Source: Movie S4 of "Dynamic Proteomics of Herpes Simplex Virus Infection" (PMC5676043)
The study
The authors infect clones of the human lung carcinoma line H1299, each carrying a different YFP-tagged host protein expressed from its own chromosomal location, with herpes simplex virus 1 (HSV-1), and follow single cells by time-lapse microscopy to study how individual cells and their proteins behave during infection.

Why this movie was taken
It follows one clone, in which the tagged protein is YTHDC1, a nuclear protein that binds m6A-containing RNA and regulates alternative splicing. The virus expresses a CFP (mTurq2) from its genome, used as a marker of viral gene expression. Yellow appears to be YTHDC1-YFP, cyan the viral CFP, and grey a transmitted-light image of the cells; the colours are not explained in the caption. Single panel, epifluorescence. In the screen, virus was adsorbed for 30 min at low dose (MOI 0.5), washed out, and cells were imaged every 20 min for 12 h; this file has 59 frames, so its exact interval and duration are uncertain. No clock or scale bar.

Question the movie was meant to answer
How do the level and distribution of YTHDC1-YFP behave over time after virus is added, and do cells with and without CFP differ?

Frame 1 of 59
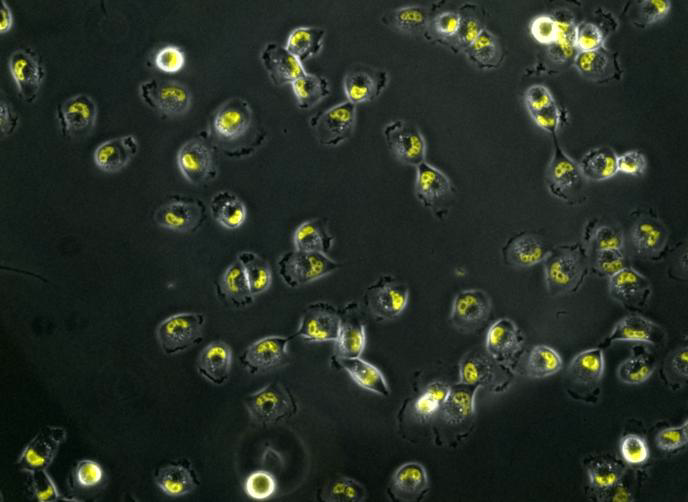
These are H1299 lung carcinoma cells, each making YTHDC1-YFP from the gene's own chromosomal locus, so the signal reports both how much of the protein there is and where it sits. YTHDC1 is a nuclear reader of m6A-marked RNA: it recruits splicing factors to nascent transcripts and, in other work, helps export methylated mRNA. HSV-1 also transcribes its genome in the nucleus using the host's RNA polymerase II, while its proteins dampen host transcription, disturb splicing and build replication compartments that push chromatin aside. The experiment asks whether YTHDC1 is lost, increased or moved as this happens. Because the virus dose is low, some cells should escape the first round and serve as neighbours for comparison; viral CFP will mark the cells expressing viral genes.

At this point no cell shows detectable CFP, so viral expression has not reached a visible level; that does not tell us which cells already carry genomes. YTHDC1 is confined to nuclei, filling the nucleoplasm around round dark holes that are almost certainly nucleoli, which exclude it. Most cells are spread, with ruffled leading edges and off-centre nuclei, as in healthy, motile cells. The few round, bright cells may be in mitosis, poorly attached or dying; their rounding concentrates the signal.

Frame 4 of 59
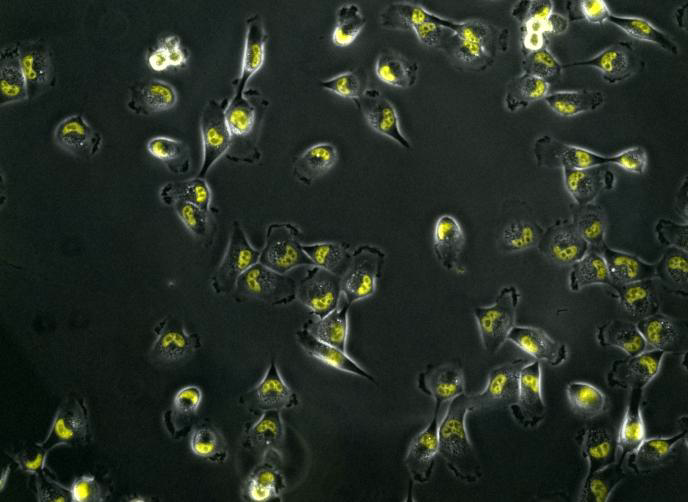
The population is still behaving like growing, motile H1299 cells. At least three of the rounded cells from the first frame, two near the upper edge and one near the lower edge, have divided, so these were entering or in mitosis rather than dying. As they rounded, YTHDC1 spread through the whole cell, as expected when the nuclear envelope breaks down and soluble nuclear proteins mix with cytoplasm. Each cell then split into two, and the lower pair is already spreading, with YTHDC1 concentrating again, probably by import into re-forming nuclei. This is a cell-cycle redistribution, not a viral effect.

Elsewhere, cells crawl, draw out long tails and let go of neighbours; one joined pair has separated. Interphase YTHDC1 remains nuclear, excluded from nucleoli, with no clear overall change, and CFP is still undetectable. In other work HSV-1 immediate-early proteins block cell-cycle progression, so these divisions fit cells that are uninfected or only just infected, but cannot distinguish the two.

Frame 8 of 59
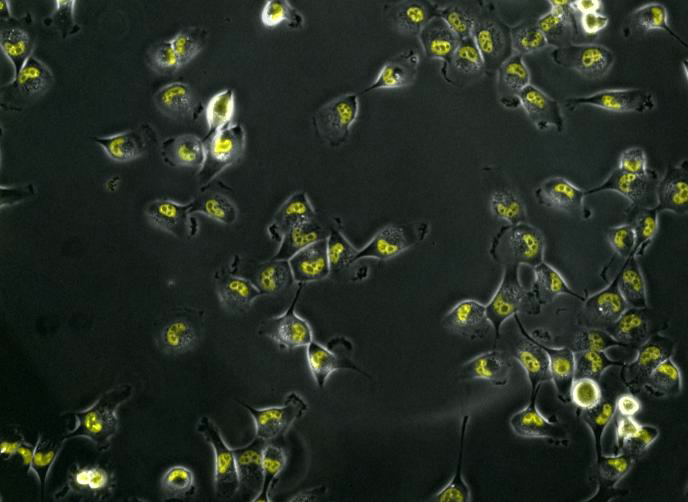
The cells are still dividing, and YTHDC1 again follows the cell cycle. In the crowded lower-right group, one cell contracts into a sphere, loses its nuclear outline with YTHDC1 spread throughout, and then splits in two. Its neighbour has rounded and is probably in mitosis, but has not yet split. Cells near the lower-left and upper-right edges also round and split. The fully round stage lasts only one or two frames, which favours mitosis over death or virus-induced rounding. The upper-left daughters from the earlier division have now flattened, with YTHDC1 back in their nuclei, supporting the re-import suggested before.

Motility also continues: a compact, isolated cell migrates down to join a neighbour and spreads. Its nucleus dims and its nucleolar holes become clear as it flattens, so part of its earlier brightness was probably cell thickness rather than more YTHDC1.

By the end, one nucleus in the upper-left cluster carries CFP just above the range of the others, probably the first sign of viral gene expression. Interphase YTHDC1 shows no consistent change, and one faint cell is too little for a comparison.

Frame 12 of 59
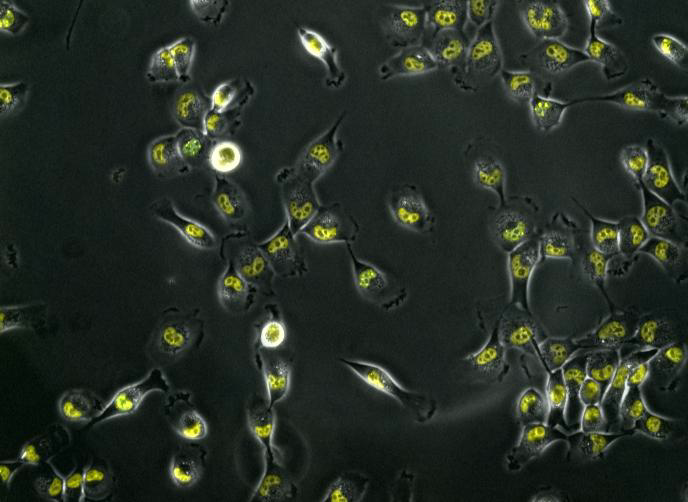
HSV-1 gene expression is now plain in a few cells. In the upper-left cluster, one cell's nucleus has gained CFP steadily over the last four frames, while its immediate neighbour shows none. CFP also rises over YTHDC1 in the large spread cell at the top of the right-hand group and in a tailed cell near the centre, and fainter signal appears in a few other scattered nuclei. This patchy onset fits low-dose infection, with genomes reaching only some cells and activating at different times; CFP also lags transcription because it must be translated and mature.

YTHDC1 is starting to move in the first of these nuclei: fine bright points of it stand out between patches of CFP. It may be collecting with splicing factors or being pushed aside by early viral domains. The large spread cell still keeps YTHDC1 smooth around nucleoli, so visible CFP does not immediately bring this change.

CFP-negative cells still divide: the large lower-right sphere splits, confirming mitosis, and its daughters spread with nuclear YTHDC1. An upper-left cell also divides. However, its neighbour and a central cell stay rounded for about three frames without splitting, so short rounding is not universal, and their fate remains open.

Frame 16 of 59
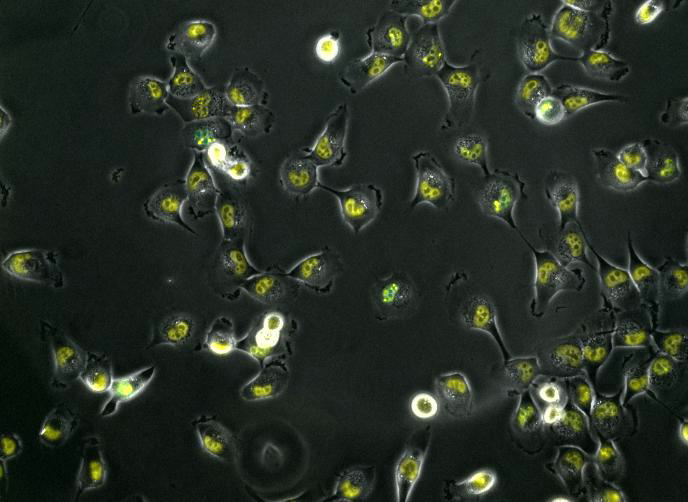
Viral gene expression is strengthening, and YTHDC1 now appears to be reorganizing inside the infected nuclei. In the isolated central cell, the upper-left cell and the large cell atop the right-hand group, CFP rises while YTHDC1 gathers into bright foci; CFP-negative nuclei keep smooth YTHDC1 around nucleoli. CFP is clearest between the foci, so overlap alone is a less likely cause of the mottling. YTHDC1 may be collecting with splicing factors in rounded speckles as HSV-1 disrupts host transcription and splicing, or being excluded from viral compartments; a speckle marker would be needed to tell. Overall loss is not evident.

Cell shape changes too: the central cell withdraws its tail and becomes compact, and a CFP-positive cell at upper right rounds up without dividing, probably reflecting virus-altered cytoskeleton and adhesion.

The two cells left unresolved have now split, so their longer rounding was mitosis. A CFP-negative cell in the lower-right group also divides.

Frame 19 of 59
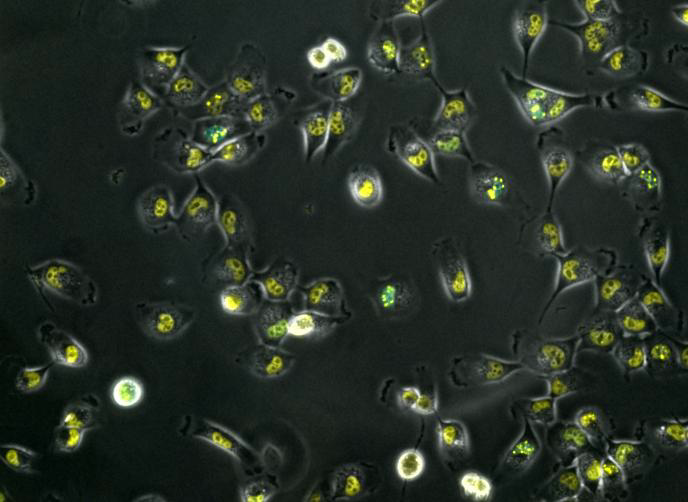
HSV-1 now appears to fuse an infected cell with its neighbours. The rounded CFP-positive cell at upper right flattens; its border with the cell above disappears, and one frame later so does its border with the cell beside it, leaving three nuclei inside one outline. CFP enters the first added nucleus as that border goes and the second a frame later, while YTHDC1 in both stays smooth around nucleoli; only the original nucleus holds coarse foci. Overlapping cells would not share CFP in steps, so this is probably a small syncytium, though no membrane marker confirms it. In other work, HSV-1 glycoproteins gB, gD and gH/gL drive such fusion (PMC8472851).

YTHDC1 is condensing into discrete foci in more cells. In the CFP-positive central cell the foci sharpen at the nuclear margin while CFP fills the space between them. The cell beside a bright pair at right and one in the lower-right group go from patchy to punctate over two or three frames; sharper focus contributes. In the upper-left cluster a cell forms foci with little CFP, whereas two central CFP-positive cells keep mostly smooth YTHDC1 around nucleoli. Visible CFP and reorganization are therefore not strictly coupled, perhaps because CFP lags early viral activity. Speckle collapse remains plausible but unproven.

A lower-left CFP-positive cell rounds and stays unsplit. Several cells without visible CFP still divide, with YTHDC1 becoming nuclear again as daughters spread.

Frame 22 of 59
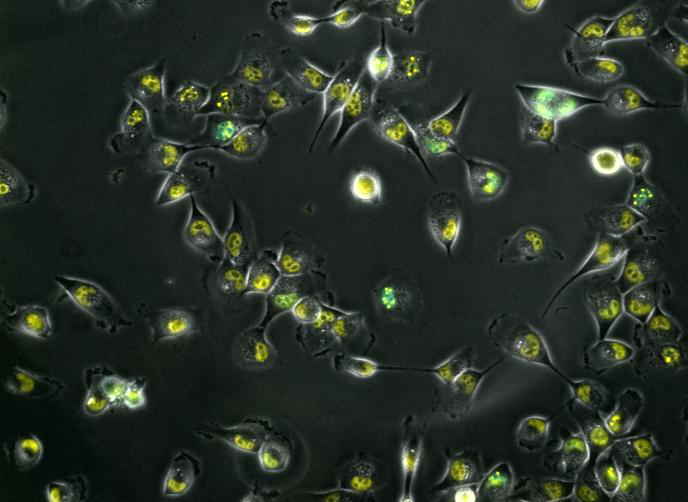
The probable syncytium at upper right is now mixing its contents. CFP climbs in all three nuclei within two or three frames, including the two that lacked it before their borders disappeared, and the body between the nuclei brightens too. Viral products made in one cell therefore seem to reach nuclei that may not have been infected themselves. The coarse YTHDC1 foci of the original nucleus blur and are no longer distinct, which could be release into a shared pool, masking by strong CFP, or thickening of the cell.

The central CFP-positive cell keeps its foci. The upper-left and upper-centre cells with foci still gain little CFP, making simple reporter delay less convincing there, though a stalled infection or a non-viral cause remains possible.

A CFP-positive cell near the top contracts into a rounded body. The rounded lower-left CFP-positive cell becomes irregular and lobed and then looks like two touching bodies, which favours an untidy division over simple cytopathic rounding. Cells without visible CFP still divide; one isolated round cell is losing its nuclear outline, probably entering mitosis, but has not split.

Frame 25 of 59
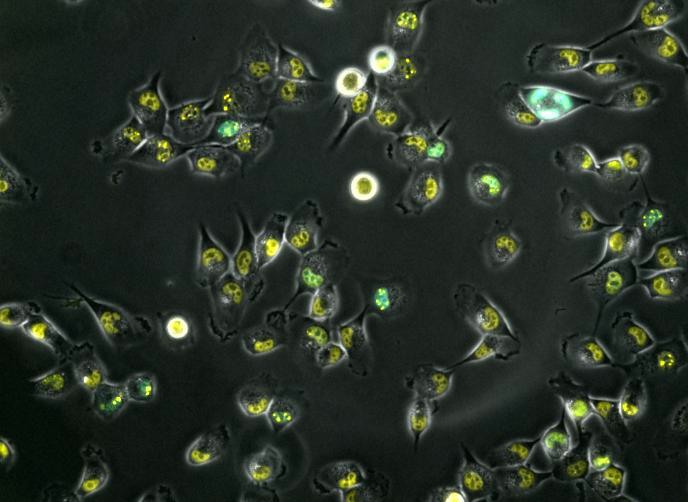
Viral gene expression has not stopped every infected cell from completing mitosis. The two CFP-positive bodies at lower left separate and quickly spread as daughters, confirming division. Both daughters carry CFP and YTHDC1 foci soon after division. Inherited infection could therefore re-establish the foci as nuclei re-form, although normal post-mitotic reassembly may contribute. This cell was perhaps already committed to division when viral expression began.

Reorganization is also spreading: the right-hand cell of the lower-centre pair changes from smooth to punctate YTHDC1 within one frame as CFP becomes clearer, fast enough to favour movement of existing protein over new synthesis. In the probable syncytium at upper right, all three nuclei brighten together around a darker centre, so CFP is still held mainly in nuclei. No foci return there, though strong CFP may mask them. The rounded CFP-positive cell at the top has not respread, consistent with lasting cytopathic rounding.

A CFP-negative cell at right divides and its daughters spread, while the isolated round cell remains unsplit, probably in prolonged mitosis. Two others round up without visible CFP, perhaps entering mitosis.

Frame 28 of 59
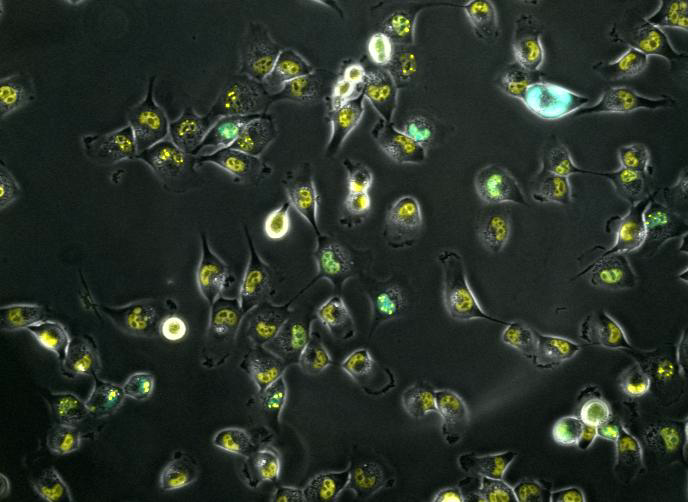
Infection and mitosis are still running side by side, and rounding alone does not separate them. The isolated round cell finally splits, and YTHDC1 is concentrating again in both daughters, so this was slow mitosis. The CFP-negative round cell at the top also divides. Its CFP-positive neighbour only elongates, so a stalled division now competes with my earlier reading of lasting cytopathic rounding. In the lower-right group, two adjacent CFP-positive cells contract within one or two frames but differ inside. The upper one, with weak CFP, loses its nuclear outline as YTHDC1 spreads through the cell, which suggests mitosis. The lower one, with more CFP, keeps both signals bunched as it rounds, which fits lost adhesion better.

YTHDC1 foci persist in the central infected cell, the lower-left daughters and several upper-left cells with little CFP. Two central CFP-positive cells still keep smooth YTHDC1, so moderate reporter expression is not sufficient for condensation. In the probable syncytium, CFP is now very bright and the three nuclei still stand out around a dimmer centre, so nuclear compartments do not look lost; this brightness hides any YTHDC1 decline.

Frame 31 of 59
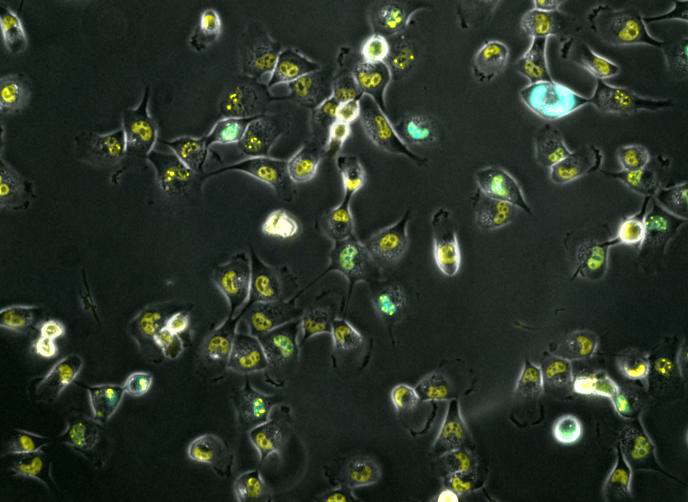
The two contracted cells in the lower-right group now part ways, which largely resolves their rounding. The upper one, with only weak CFP, splits within one frame and its daughters begin to flatten against the cells beside them, so it was in mitosis. The other stays spherical, loses contact with the group and becomes more strongly CFP-positive, which makes virus-driven loss of adhesion more likely, though mitotic arrest is possible. The CFP-positive cell at the top has rounded up again without cleaving, so its earlier elongation was not the start of a successful division.

YTHDC1 also condenses beside the probable syncytium: the spread cell just to its right turns from smooth to several sharp foci over about two frames, with no visible CFP. This may be early infection passed from the bright cell, before the reporter shows, though earlier independent infection is possible.

Cells without visible CFP keep cycling: two at lower left and one at upper centre split, and one at right rounds up, probably entering mitosis.

Foci persist in the central infected cell and in upper-left cells with little CFP, while two central CFP-positive nuclei remain smooth. Condensation therefore lasts for hours, if frames are about 20 min apart, and still does not track CFP level.

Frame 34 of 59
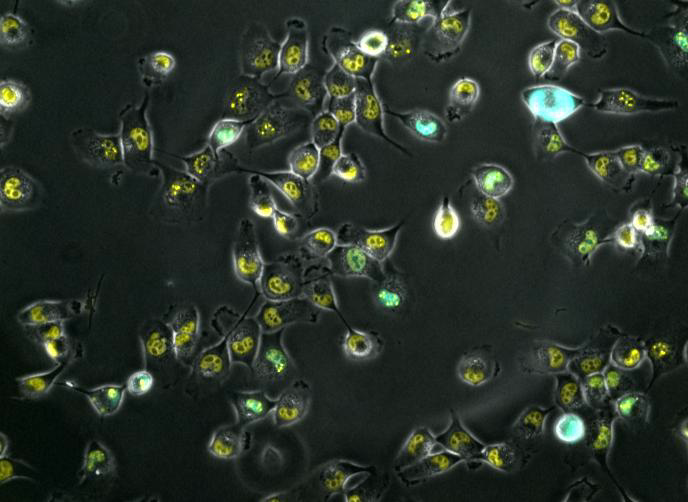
YTHDC1 now starts to reorganize in one of the two central CFP-positive cells that had kept it smooth. In the lower of the two, at the edge of the crowded cluster, small foci gather along one side of the nucleus. Its neighbour's nucleus looks larger and rounder, with CFP more even across it, but has no clear foci. Condensation can therefore follow visible CFP by hours, if frames are about 20 min apart, so the smooth state was at least partly a delay rather than resistance. Probably foci mark a particular stage of host-nuclear disruption, reached at different times in different cells.

In the lower-right group, the weakly CFP-positive daughters have flattened with mostly smooth YTHDC1 around nucleoli, so dividing with CFP does not by itself produce foci. The detached sphere there gains CFP without splitting or respreading, which strengthens viral rounding over mitosis. The CFP-positive cell at the top also stays round and uncleaved.

Cells without visible CFP still cycle: the bright central cell and the rounded one at right split. An isolated spindle-shaped cell contracts, perhaps entering mitosis.

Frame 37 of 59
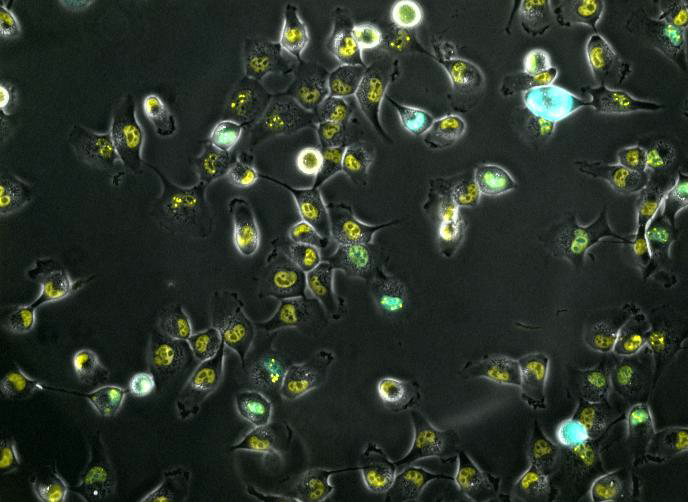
YTHDC1 condensation is progressing in the late-responding cell at the lower edge of the central cluster: its small foci have become a few bright, coarser bodies, with CFP clearer between them. Probably existing protein is being drawn into these bodies, or neighbouring foci are merging. The infected cell just below it goes the other way: as it becomes compact and brighter in CFP, its foci shrink to the nuclear poles and then vanish into an even signal. Foci are therefore not a fixed endpoint, although thickening and strong CFP may hide small ones. The other late cell, with a large round nucleus, still keeps YTHDC1 smooth around nucleoli.

Around the probable syncytium, more neighbours respond: one touching it from above rounds up with CFP, and one below gains CFP with patchy YTHDC1. This clustering suggests local spread, but shared early infection is possible. Elsewhere, a CFP-positive cell at the top edge, with patchy YTHDC1, rounds within one frame; both signals become even across it, and it stays unsplit for three frames. Mitosis and viral rounding both remain possible. The detached sphere at lower right is still uncleaved.

Cells without visible CFP keep cycling. The contracting isolated cell rounds, splits and begins spreading over three frames, confirming mitosis, and a cell in the central cluster has just rounded with YTHDC1 dispersed, probably entering it.

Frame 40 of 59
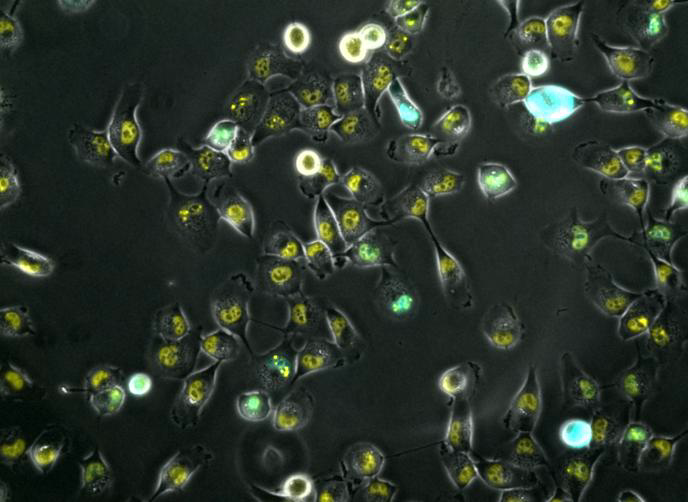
HSV-1-infected cells are still able to complete mitosis well after viral expression is visible. The CFP-positive cell at the top edge, whose rounding I left open, splits within one frame, and by the end its two daughters are flattening with YTHDC1 concentrated again, so that rounding was mitosis. The CFP-positive sphere just beside it, and the detached one at lower right, remain uncleaved, which keeps arrest or viral loss of adhesion more likely there.

In the spread cell to the right of the probable syncytium, CFP now appears in the nucleus, about eight frames after its YTHDC1 foci formed. There, at least, foci were an early sign of infection that the reporter had not yet shown.

In the late-responding cell below the central cluster, YTHDC1 stays in coarse bodies, mostly at the nuclear margin, with CFP filling the interior. This resembles the older infected cell at the centre and fits exclusion by viral compartments or gathering into enlarged speckles, but the compact infected cell below still shows no foci, so the route is not uniform.

Among cells without visible CFP, two near the top and one at the bottom round up, probably entering mitosis. The rounded one in the central cluster has not split after four frames, so its mitosis may be slow or arrested.

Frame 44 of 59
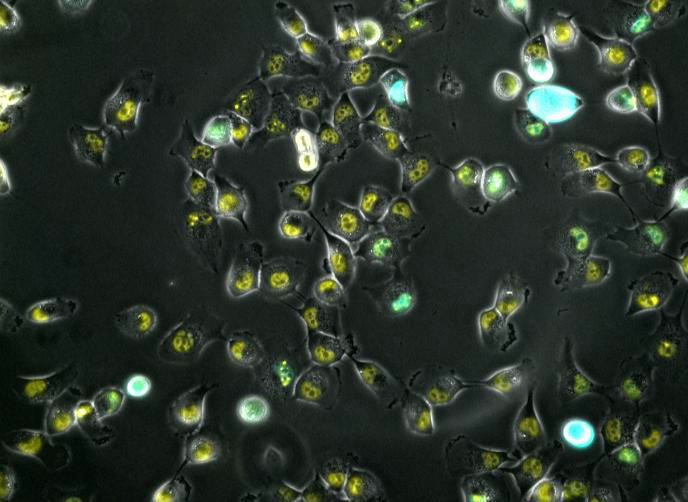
A cell can stay round for a long time and still be in mitosis. The CFP-negative round cell in the central cluster, which I thought might be arrested, splits after about six frames and its two bodies are still bright and round. The three other CFP-negative round cells, two at the top and one at the bottom, split sooner. Most of their daughters have flattened with YTHDC1 back in nuclei, as expected from re-import. By contrast, the CFP-positive spheres at upper and lower right have stayed round longer without cleaving, which favours viral rounding or a virus-imposed mitotic arrest, as reported in this cell line (PMC6570482).

A compact CFP-positive cell below the central cluster becomes fully round, and CFP and YTHDC1 lose their nuclear outline. Mitosis or cytopathic change could explain this. At upper right, the cell beside the probable syncytium, whose foci formed before its CFP, contracts as CFP strengthens and its foci become hard to see. Foci, then reporter, then rounding is a plausible order of infection there.

YTHDC1 remains in coarse bodies in the late-responding cell. The CFP-positive cell with the large nucleus now has CFP in broad patches but no discrete YTHDC1 foci, perhaps because viral compartments are forming without condensation. The foci also persist in upper-left cells with little CFP.

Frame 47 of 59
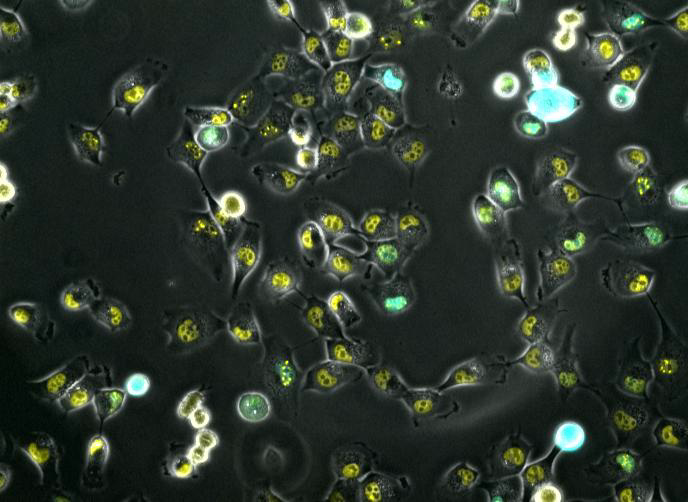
Infected cells are losing their hold on the surface while uninfected-looking neighbours go through mitosis on schedule. The round CFP-positive cell below the central cluster stays uncleaved for the whole interval, with CFP and YTHDC1 spread through it, and the contracting cell beside the probable syncytium becomes a sphere, making cytopathic rounding more likely but unproven. At right, a cell touching a bright infected partner gains CFP while YTHDC1 stays nuclear; delayed onset, shared infection before division or local spread could explain this.

YTHDC1 foci are maintained rather than newly formed in two cells at right with little CFP: both had sharp foci several frames ago, and their blurring and return follow the focus of the whole field. In the large-nucleus infected cell, YTHDC1 looks finely mottled, with CFP in the gaps. Sharper focus contributes, but the pattern suggests YTHDC1 is beginning to be squeezed into the space between viral compartments, which weakens my idea that they form there without displacing it.

Two neighbouring CFP-negative cells at lower left round and split almost together, as does one at upper right, so mitosis remains fast there. A left-cluster cell rounds, probably entering mitosis.

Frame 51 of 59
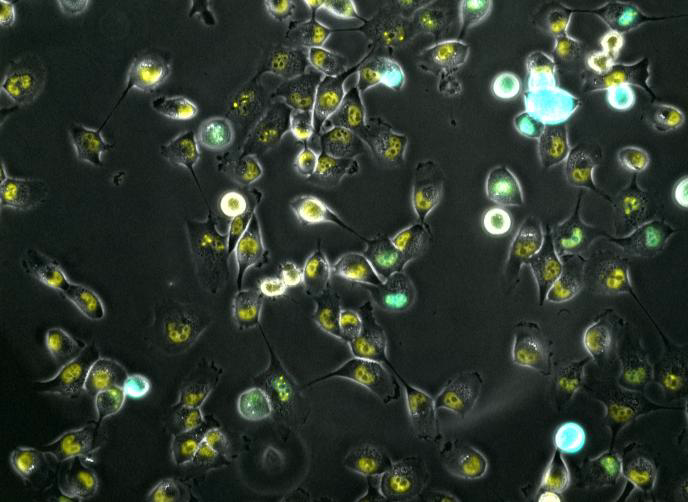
Infection is now loosening the adhesion and nuclear organization of more cells, while uninfected-looking neighbours still divide quickly. In the left cluster, the compact CFP-positive cell detaches and becomes round over about two frames. CFP and YTHDC1, earlier concentrated in its nucleus, spread through most of the body with irregular granules, which suggests lost compartmentation, though mitotic entry remains possible. The strongly CFP-positive cell at the edge of the central cluster also retracts into a compact body, probably cytopathic rounding. At right, the lower cell of a CFP-positive pair becomes a sphere within one frame while its partner stays attached; it has not split, so mitosis and viral rounding are both open.

In contrast, a central CFP-negative cell rounds, disperses YTHDC1, splits and starts to flatten within about three frames, and one at upper right also divides. The lower-left daughters have spread with YTHDC1 back in nuclei. The left-cluster CFP-negative sphere is still uncleaved after four more frames, so slow mitosis or arrest is likely. Foci persist in several cells with little CFP.

